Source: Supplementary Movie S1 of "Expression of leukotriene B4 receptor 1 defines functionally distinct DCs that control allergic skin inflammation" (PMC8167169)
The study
The authors sort mouse dendritic cells by how much BLT1, a receptor for the lipid mediator LTB4, they carry on their surface (BLT1-hi and BLT1-lo), and compare the two groups' movement, gene expression and role in allergic skin inflammation.

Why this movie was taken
It is one of a pair of in vitro chemotaxis assays with LTB4. The cells were grown from C57BL/6J mouse bone marrow with GM-CSF and sorted; this is most likely the BLT1-hi group (inferred from movie order, not labelled). Unlabelled cells were filmed by phase contrast in a TaxiScan optical chamber, single view. Cells were placed in the bottom chamber; 100 nM LTB4 was added to the head chamber to form a gradient. The paper does not explain the small rectangles or black arcs. Methods give 10 s intervals for 10 min, but the file has 162 frames, so timing is uncertain. No clock or scale bar.

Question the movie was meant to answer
Do these cells move when LTB4 is supplied from the opposite chamber, and if so, how fast, how straight and in which direction?

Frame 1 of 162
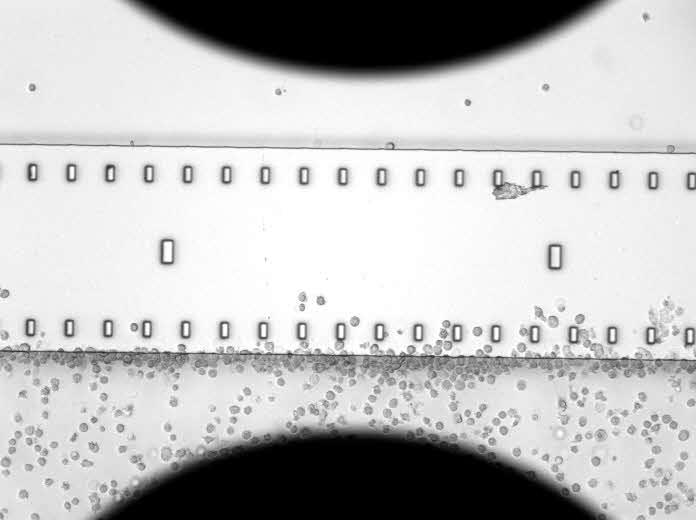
These dendritic cells, matured from mouse marrow with GM-CSF and probably BLT1-hi, are waiting at one edge of a shallow terrace that separates them from the chamber receiving LTB4. BLT1 is a Gi-coupled receptor. In other leukocytes, uneven receptor occupancy across the cell drives Gβγ, PI3K and Rac signalling, so that actin polymerises at the up-gradient side while myosin II contracts the rear. A responding cell should therefore elongate, extend a leading edge and crawl across the terrace toward the LTB4. The small rectangles are probably pillars that hold the terrace open and barriers the cells must pass between.

The population is still essentially at its starting line. Most cells lie scattered in their loading chamber or crowded against its edge, and most are round, with only a few irregular outlines and no shared front-to-rear axis. Some cells already sit among the first pillars and a few just beyond, but the middle of the terrace is almost empty. Those early entrants could have been pushed in during loading or could have begun migrating, and one frame cannot tell which. The few cells in the LTB4 chamber likewise cannot be counted as arrivals. The gradient itself is invisible, so only sustained, directed movement will report it.

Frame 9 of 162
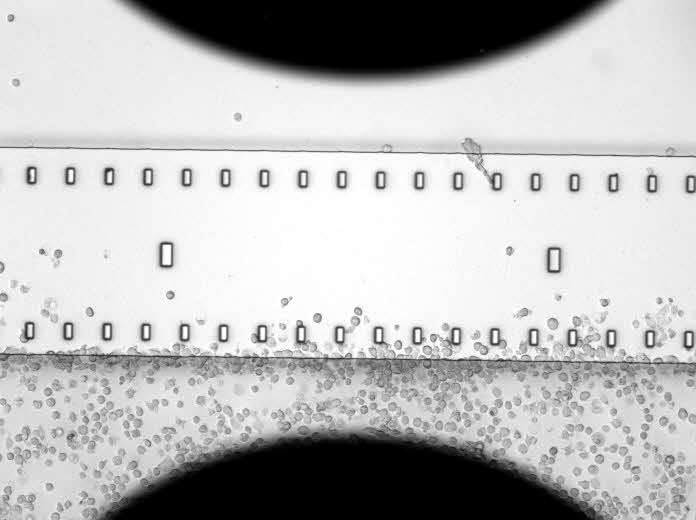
The dendritic cells have mostly been moved by fluid rather than by their own motility. In the first four frames those on the terrace hold nearly still, including early entrants beyond the first pillars, so these were more likely left there by loading than by migration. Weak flow is already present, though: one compact cell is carried across the whole terrace between frames 2 and 4, far faster than crawling. Then, within one frame step, some terrace cells are swept aside or replaced, the loading chamber continues to fill, and an inert clump of debris swings to a new position. The view itself shifts slightly at that step, and so does the paired assay at the same frame number, which fits someone handling the instrument. In this kind of chamber the attractant is added after the first images are taken (PMC5374612), so this is probably the LTB4 addition and the start of the gradient.

Afterwards a few isolated, rounded cells move several cell diameters between frames, mostly toward the LTB4 side but one partly back, so they are still drifting. Most cells at the edge remain round and in place. A few near the pillars look elongated, perhaps beginning to polarise, but no directed front has formed.

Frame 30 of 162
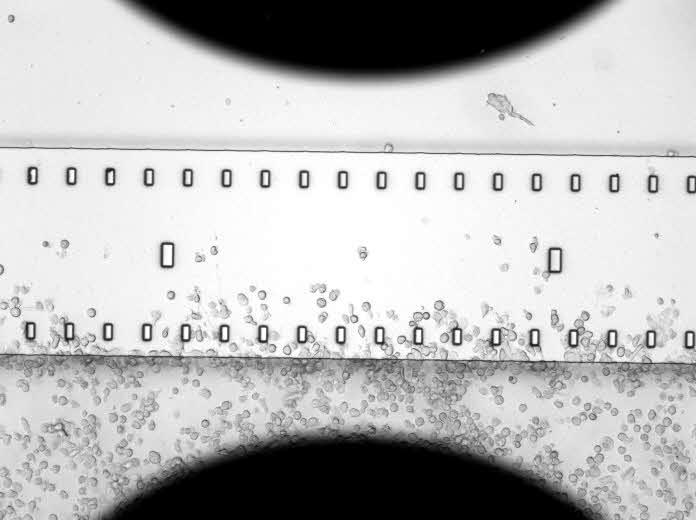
The dendritic cells have now begun migrating in earnest, with more of them passing between the first pillars and spreading onto the terrace toward the LTB4 side. Flow no longer explains the advance. The debris clump shifts early in this interval and then stays put, and several rounded cells on the terrace barely move, while neighbouring cells keep advancing. That selective movement points to crawling, although a few isolated cells may still be drifting.

Many advancing cells are irregular or elongated, consistent with a protruding front and contracting rear, probably driven by BLT1-Gi signalling; neither actin nor receptor activity is visible here. Recruitment is uneven: a few leaders are about halfway across, most migrants remain just beyond the first pillars, and many cells at the edge are still round. Cells may differ in adhesion, maturation or when the gradient reaches them. No leader has visibly crossed the far pillars, and without a no-LTB4 control, net movement into empty space could include some random dispersal.

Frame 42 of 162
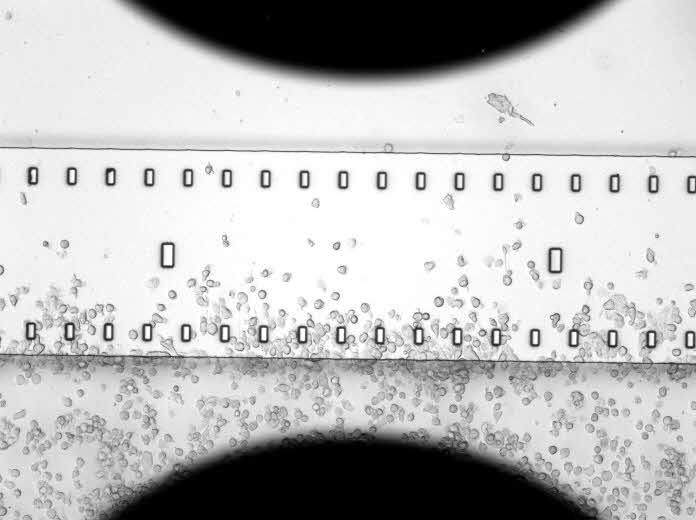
The leading dendritic cells have now crossed the terrace, giving the first convincing sign of sustained migration toward the LTB4 chamber. Two leaders that began near mid-terrace advance step by step on fairly straight paths: one passes the far pillars and pauses at the LTB4-side edge, the other slows, rounds up and stops among those pillars. Meanwhile the debris and a pair of rounded cells stay put, so bulk flow cannot explain this progress. Persistent BLT1-Gi signalling probably keeps protrusion at the same side of each cell. Some followers trail thin processes, consistent with a rear that is slow to detach.

Behind them, the main body starts to move: the number of cells between the first pillars and mid-terrace nearly doubles, but most remain in that band, so the response is still staggered. The leader that reaches the edge covers about two-thirds to three-quarters of a cell diameter per frame. If the terrace is the standard 260 µm (PMC5374612), that is about 11 µm. At 10 s per frame it would mean some 65 µm/min, against about 5 µm/min for dendritic cells elsewhere (PMC6797211), so the true interval is probably longer. Dispersal into empty space still cannot be excluded for the slower followers.

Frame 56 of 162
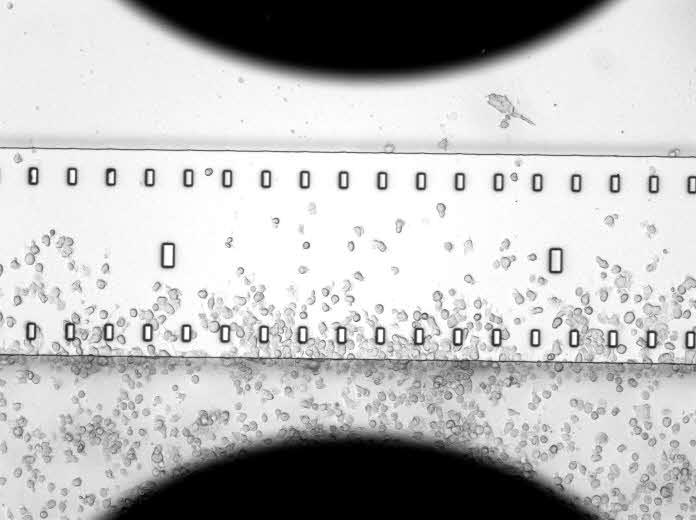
Leading dendritic cells now leave the terrace and enter the LTB4 chamber, while a second wave follows. One leader crosses the last third of the terrace at about a cell diameter per frame, passes the far edge, then hovers just beyond it. The cell that had paused at that edge also enters and appears to stop against the debris, which stays fixed, so flow does not explain either crossing. Two more cells reach the far side. The stalling probably reflects loss of directional information: LTB4 should be nearly uniform inside its reservoir, leaving BLT1 evenly occupied, although receptor desensitisation or poorer adhesion could also contribute.

Behind them, the population spreads deeper, with a loose group on one flank near mid-terrace. Cells alternate between elongated and rounder shapes, and some trail thin tethers, consistent with cycles of protrusion and rear retraction. The rounded cell sitting motionless among the far pillars is not an unresponsive one: it is the second early leader, which crawled there and then stopped. Migrants can therefore arrest high in the gradient as well as beyond it, as expected if occupied or desensitised BLT1 gives little contrast there, or if the cell has simply stuck. The densely packed rear still leaves some random dispersal possible.

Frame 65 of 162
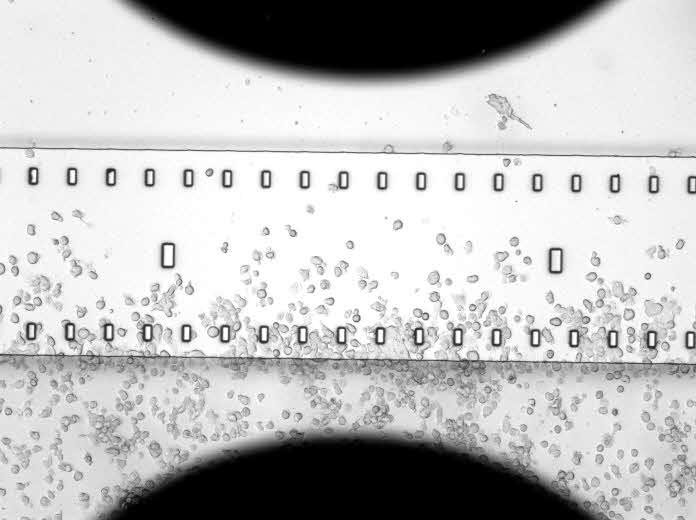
The dendritic cells are now filling the terrace from behind. The second wave has carried many cells from the first-pillar band toward mid-terrace, while only a few reach the far side. One irregular, flattened cell advances steadily to the far pillars at about the earlier leaders' pace. The leading cells of the group on one flank gain only about two cell diameters over the whole interval, so speed differs widely even on the same terrace. Some mid-terrace cells pause or shift sideways. The debris and the isolated rounded cells stay in place, so the advance still looks like crawling.

Several migrants have joined small clusters near the first pillars, some touching through thin processes. Crowding between pillars may suffice, although activated leukocytes can also release LTB4 and relay the signal; this movie cannot distinguish these. Cells at the LTB4-side edge still linger rather than penetrate deeper, which fits weakened guidance beyond the terrace. The continuing net advance favours chemotaxis, but crowding-driven spread remains possible without a control.

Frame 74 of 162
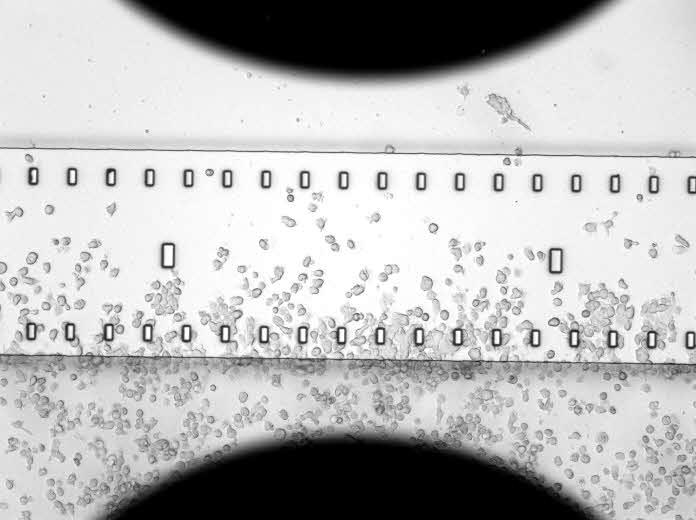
The dendritic cells are still moving toward LTB4, but their paths are becoming less uniform. A close pair steadily crosses the upper terrace to the far pillars at under half a cell diameter per frame, slower than the first leaders. A nearby migrant keeps remodelling its shape yet slides several diameters sideways with almost no forward gain, so being motile does not ensure being well oriented. Local gradient distortion, receptor desensitisation or contact with neighbours could all weaken its steering.

At the far edge, a lingering cell apparently resumes crawling and moves well into the LTB4 chamber beside the stationary debris. That qualifies my earlier stalling argument: some arrivals pause rather than stop, and they could be following a residual gradient or moving randomly.

Behind them, the second wave thickens toward mid-terrace and compact clusters form beyond the first pillars, especially on one flank. Adhesion, crowding or LTB4 relay could hold them together. The loading chamber remains well stocked, so crowding-driven spread is still possible.

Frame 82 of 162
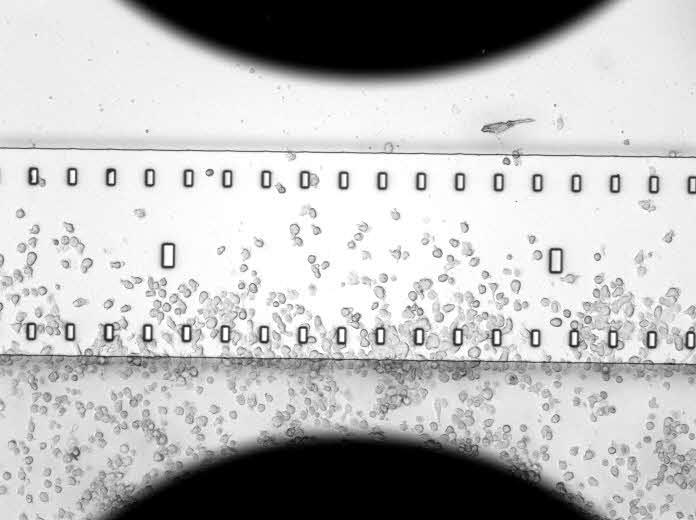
The dendritic cells keep feeding the second wave across the terrace, and some go all the way. One small cell, starting just short of the far pillars, slips between them into the LTB4 chamber at roughly half a cell diameter per frame, close to the early leaders' pace. The close pair seems to separate: one cell probably reaches the far edge while its partner stalls among the pillars, so neighbours in nearly the same gradient still steer or adhere differently.

In the LTB4 chamber, a cell reaches the debris, which swings round abruptly as a cell appears beyond its other end. Rounded cells at the far pillars and edge hold still, so traction from the cell is likelier than bulk flow, though a local current remains possible. The debris is therefore no longer a clean flow marker.

Behind them, the compact cluster below one central pillar loosens into separate migrants while another group thickens nearby. Such contacts look transient, favouring crowding or weak adhesion over stable aggregation; LTB4 relay remains untested.

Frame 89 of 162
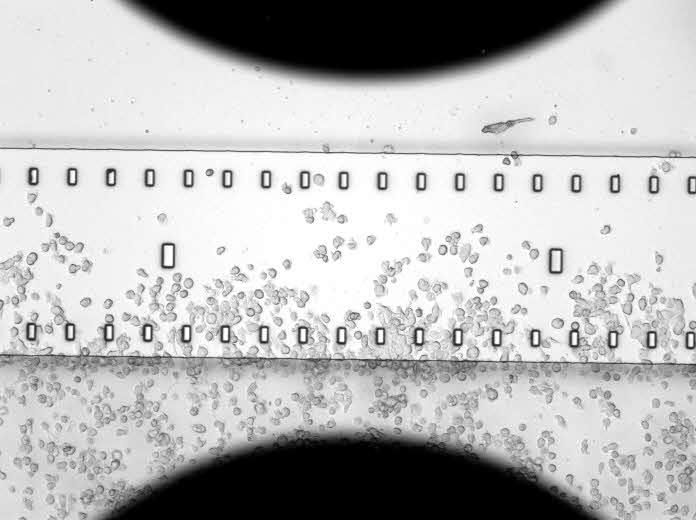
The dendritic cells are still gaining ground, but progress toward LTB4 is now patchy. On one flank, a migrant slips past the far pillars at roughly half a cell diameter per frame, with some sideways drift. In the central terrace, by contrast, the foremost cells gain almost nothing while followers catch up. They touch, change shape and regroup into two loose groups within a few frames, which again favours brief contact over firm adhesion.

Behind these groups, a nearly clear band opens between mid-terrace and the crowd at the first pillars. Cells that stay ahead without close neighbours behind are not simply being pushed, so crowding is a weaker explanation for them, though random dispersal remains possible.

One cell at the LTB4-side edge apparently creeps along it, and another hovers beside the now stationary debris. This motility without forward progress fits weak steering, perhaps from a flattening gradient or BLT1 desensitisation; neither is visible here.

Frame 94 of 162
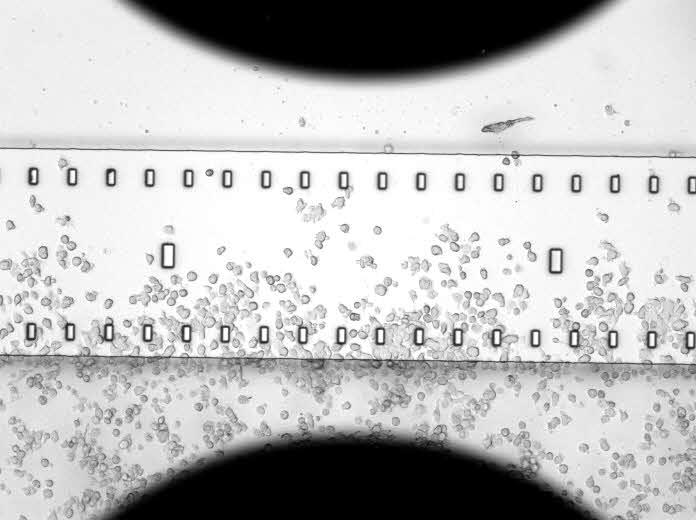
The dendritic cells are still spreading toward LTB4, but the ones furthest along no longer share a heading. On one flank a migrant reaches the far pillars at close to a cell diameter per frame, and near the centre a cell from the edge region enters the LTB4 chamber. On the opposite flank, the cell that had recently slipped past the far pillars appears to turn back and re-enter the terrace. Beside the motionless debris, another cell travels several diameters sideways. These cells remain motile but steer poorly, as expected if the gradient is shallow there or BLT1 is desensitised; random reorientation would look the same.

In the upper central group, one or two cells pull ahead to the pillars while the rest spread, touch and stay almost level, so these contacts still look loose. Followers are partly refilling the clear band behind them, and a dense, flattened patch persists around the first pillars. Supply from the rear therefore continues, leaving crowding a possible contributor there.

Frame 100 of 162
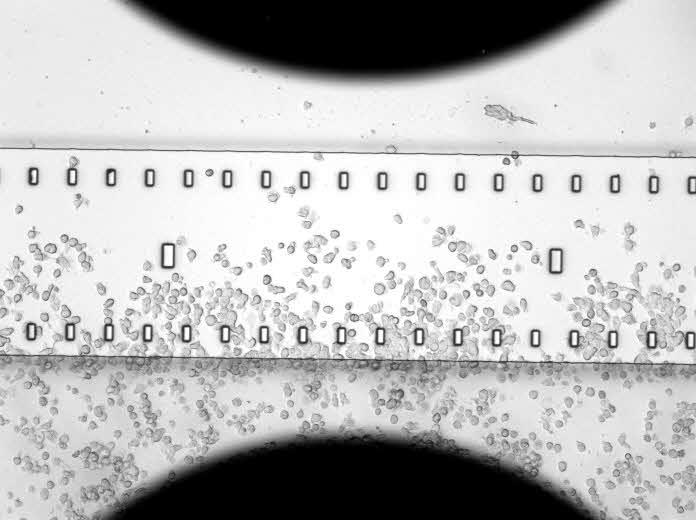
The dendritic cells keep moving, but forward progress is now confined to a few individuals. The clearest success is a cell from the upper central group that slips between the far pillars and reaches the LTB4-side edge, veering sideways as it goes. Its neighbours spread apart with little net gain. On one flank a cell apparently touches the far edge and comes back to the pillars, while on the other the foremost cells seem to lose ground. Active motility with inconsistent headings again suggests that directional input is weak near the source, from a flatter gradient or desensitised BLT1, though random walking would look similar.

Followers from the crowded rear now occupy more of the central terrace, so recruitment continues, while dense clusters around the first pillars barely advance.

The debris swings again with no separate cell visibly pulling it, which weakens my earlier traction explanation. Rounded cells at the far edge stay fixed, so any current would be local.

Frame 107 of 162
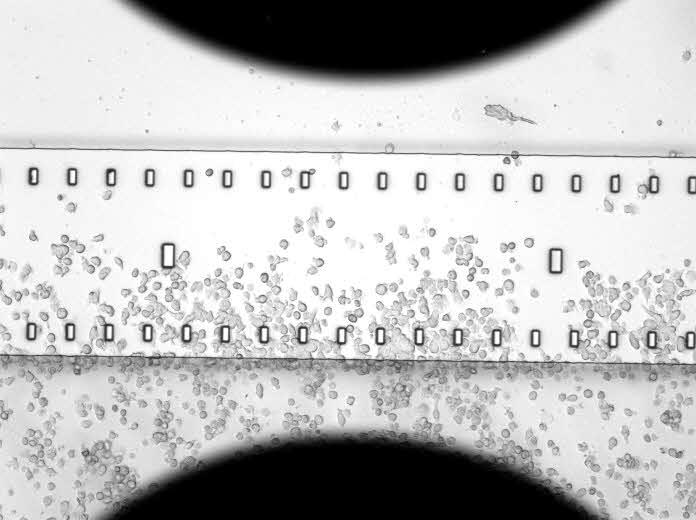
The dendritic cells keep remodelling and crawling, but their net advance again depends on a few individuals. A close pair ahead of the central group reaches the far pillars at under half a cell diameter per frame. On the flank where the foremost cells had seemed to lose ground, migrants now reach the pillar row, so that reversal looks like a temporary loss of heading rather than a lasting failure to respond. The debris and the rounded cells at the far edge stay fixed, which favours crawling over flow.

Behind these leaders, the central and opposite-flank groups regroup with little forward gain, and fewer cells remain ahead on that flank. At the LTB4-side edge, one cell sits just inside the chamber and another on the boundary; they come close in between, so it is unclear which has entered and which has returned. Pausing, recovery and wandering fit a shallow or noisy gradient, or partly desensitised BLT1, but persistent random migration could also contribute.

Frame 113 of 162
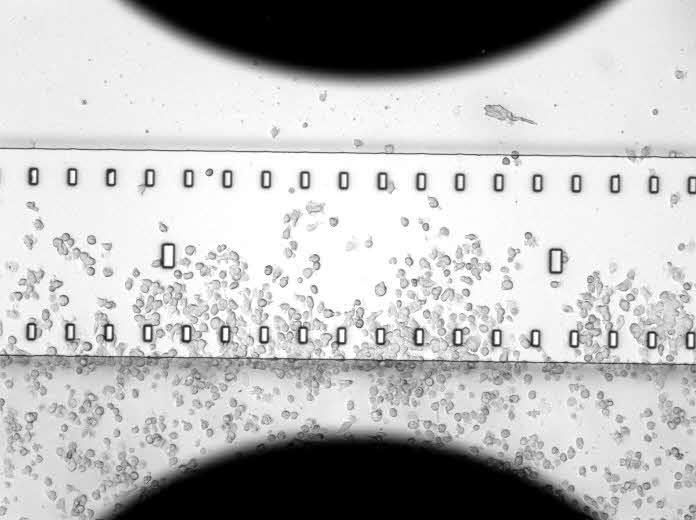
The dendritic cells deliver a fresh burst of arrivals, so guidance near the LTB4 source is not simply exhausted. The close pair from the central group appears to leave the far pillars and enter the LTB4 chamber, averaging about two-thirds of a cell diameter per frame. On one flank, two migrants from the pillar row reach the far edge at a similar pace, while the cell waiting on the central boundary moves just inside and the one ahead goes deeper. The debris and rounded cells at the far edge stay fixed, favouring crawling. These coordinated crossings weaken my suggestion that a flat gradient or desensitised BLT1 broadly limits steering there, although a cell travelling sideways along the pillars shows that orientation still varies.

Behind them, the main groups gain little, but cells part around a clear patch in the central terrace and new leaders emerge from its margins. They fill space unevenly, which does not look like a uniform push from the rear; random dispersal remains possible.

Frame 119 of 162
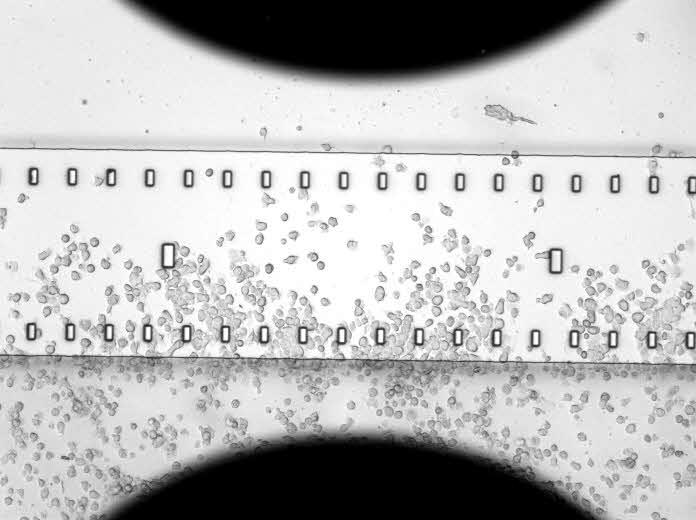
The dendritic cells do not sustain the last burst of arrivals; much of it reverses. A cell that had gone deeper into the LTB4 chamber crawls about four cell diameters back to the edge. One just inside the chamber creeps along the edge until it meets a fixed, rounded cell, then probably slips back onto the terrace. On one flank, a cell from the edge group also seems to step back toward the pillars, while a lone cell deep in the chamber moves several diameters sideways and farther in. The debris stays fixed, so flow is an unlikely cause. I gave the earlier burst too much weight: crossing does not guarantee retention, consistent with weak guidance or BLT1 desensitisation beyond the terrace, or random walking.

On the terrace, some of the central upper group approach the far pillars as neighbours spread sideways into the clear patch. Behind them, cells gather around the large mid-terrace pillar while gaps open and partly refill. At the first pillars, a few cells stretch into long, bent shapes, probably because the front advances while the rear stays attached or squeezed by neighbours. Recruitment therefore continues, with little net gain.

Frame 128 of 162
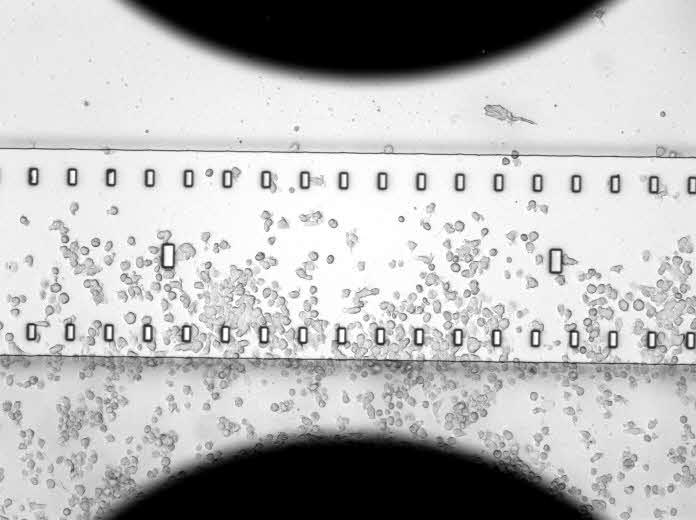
The dendritic cells push forward again: after holding steady from about frame 82 to 113, the upper half of the terrace gains roughly a third more cells between frames 119 and 128, mostly just past mid-terrace. They advance while also gathering. Migrants beside the large mid-terrace pillar thin out, while a compact patch forms beside them, just beyond the first pillars, growing denser as neighbouring gaps open. Cells in the loading chamber also draw into irregular clumps with clear space between them. My earlier preference for crowding as the cause of clustering therefore looks too simple: pressure should spread cells into free space, not gather them. Mutual adhesion or a local attractant could do this; activated leukocytes can relay LTB4, as in neutrophil swarming, but no secretion is visible here.

Near the source, guidance still fails for some. One cell from the recent burst of crossings, after hovering just inside the LTB4 chamber, crawls back over the edge and down to the far pillars, step by step and unmistakably. On the same flank another goes the opposite way and reaches the edge, and the lone deep cell travels farther in while the debris stays fixed. Opposite headings at the same time point to crawling without a shared cue there.

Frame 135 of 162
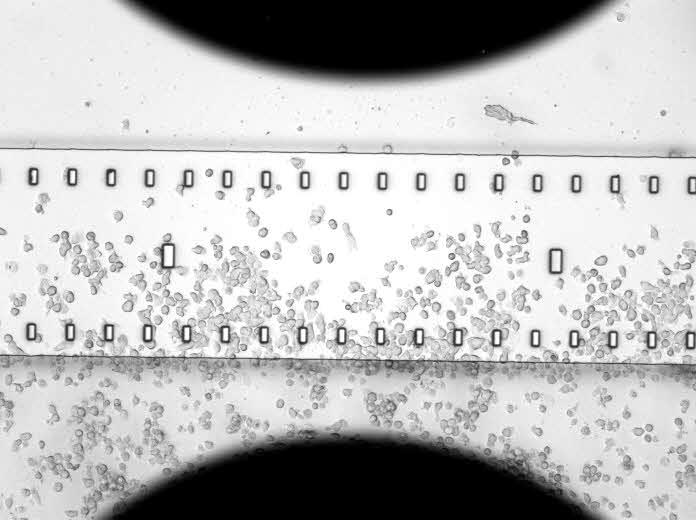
The dendritic cells' clusters prove short-lived and mobile. The compact patch beyond the first pillars extends about two or three cell diameters toward mid-terrace, then loosens into individual cells, while migrants on the adjacent flank draw into a new group beside the large pillar. Clumps in the loading chamber also shift and reform. This weakens the swarm-like relay I suggested: a sustained focus should keep recruiting cells. Brief adhesion, or weak and short-lived local LTB4 release, fits better, with the imposed gradient still probably biasing the patch forward.

Near the source, progress remains individual. One cell squeezes past the far pillars, then creeps sideways without reaching the edge; another appears to leave the edge and move a couple of diameters into the LTB4 chamber. The lone deep cell now wanders back and forth rather than farther in, as expected where LTB4 is nearly uniform, though random motility would look alike. The debris stays fixed, favouring crawling over flow.

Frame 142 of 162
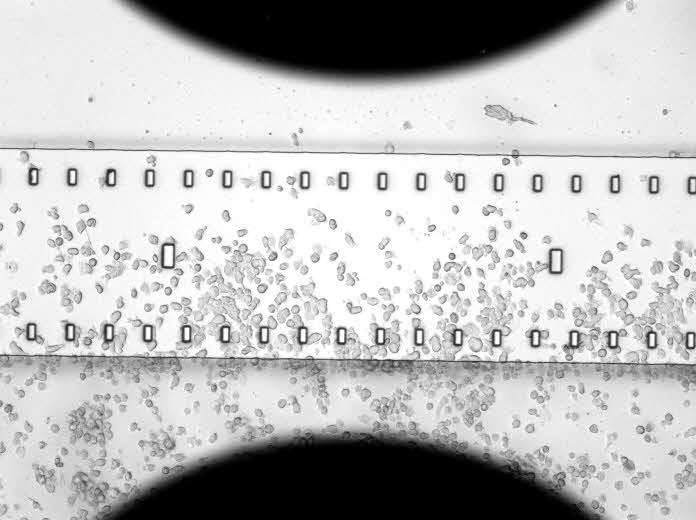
The dendritic cells in the loading chamber now gather into a compact clump that keeps tightening. A loose group on one flank draws together step by step into a rounded mass, clearing space around it, and a second clump condenses deeper in the chamber. I was too quick to call the clusters short-lived: that fits those on the terrace, but this one persists. Adhesion between dendritic cells or LTB4 relay could drive it, possibly easier here, where the imposed gradient should be weak; neither is visible, and a local current could also help.

On the terrace the opposite trend holds. The flank group beside the large pillar scatters into separate migrants, some trailing thin tethers, and the gap in the central terrace partly fills.

Near the source, a cell creeps along the edge to a fixed rounded one, then apparently enters the LTB4 chamber, while the wandering deep cell probably returns to the edge. The debris stays still, so this looks like active, poorly directed crawling.

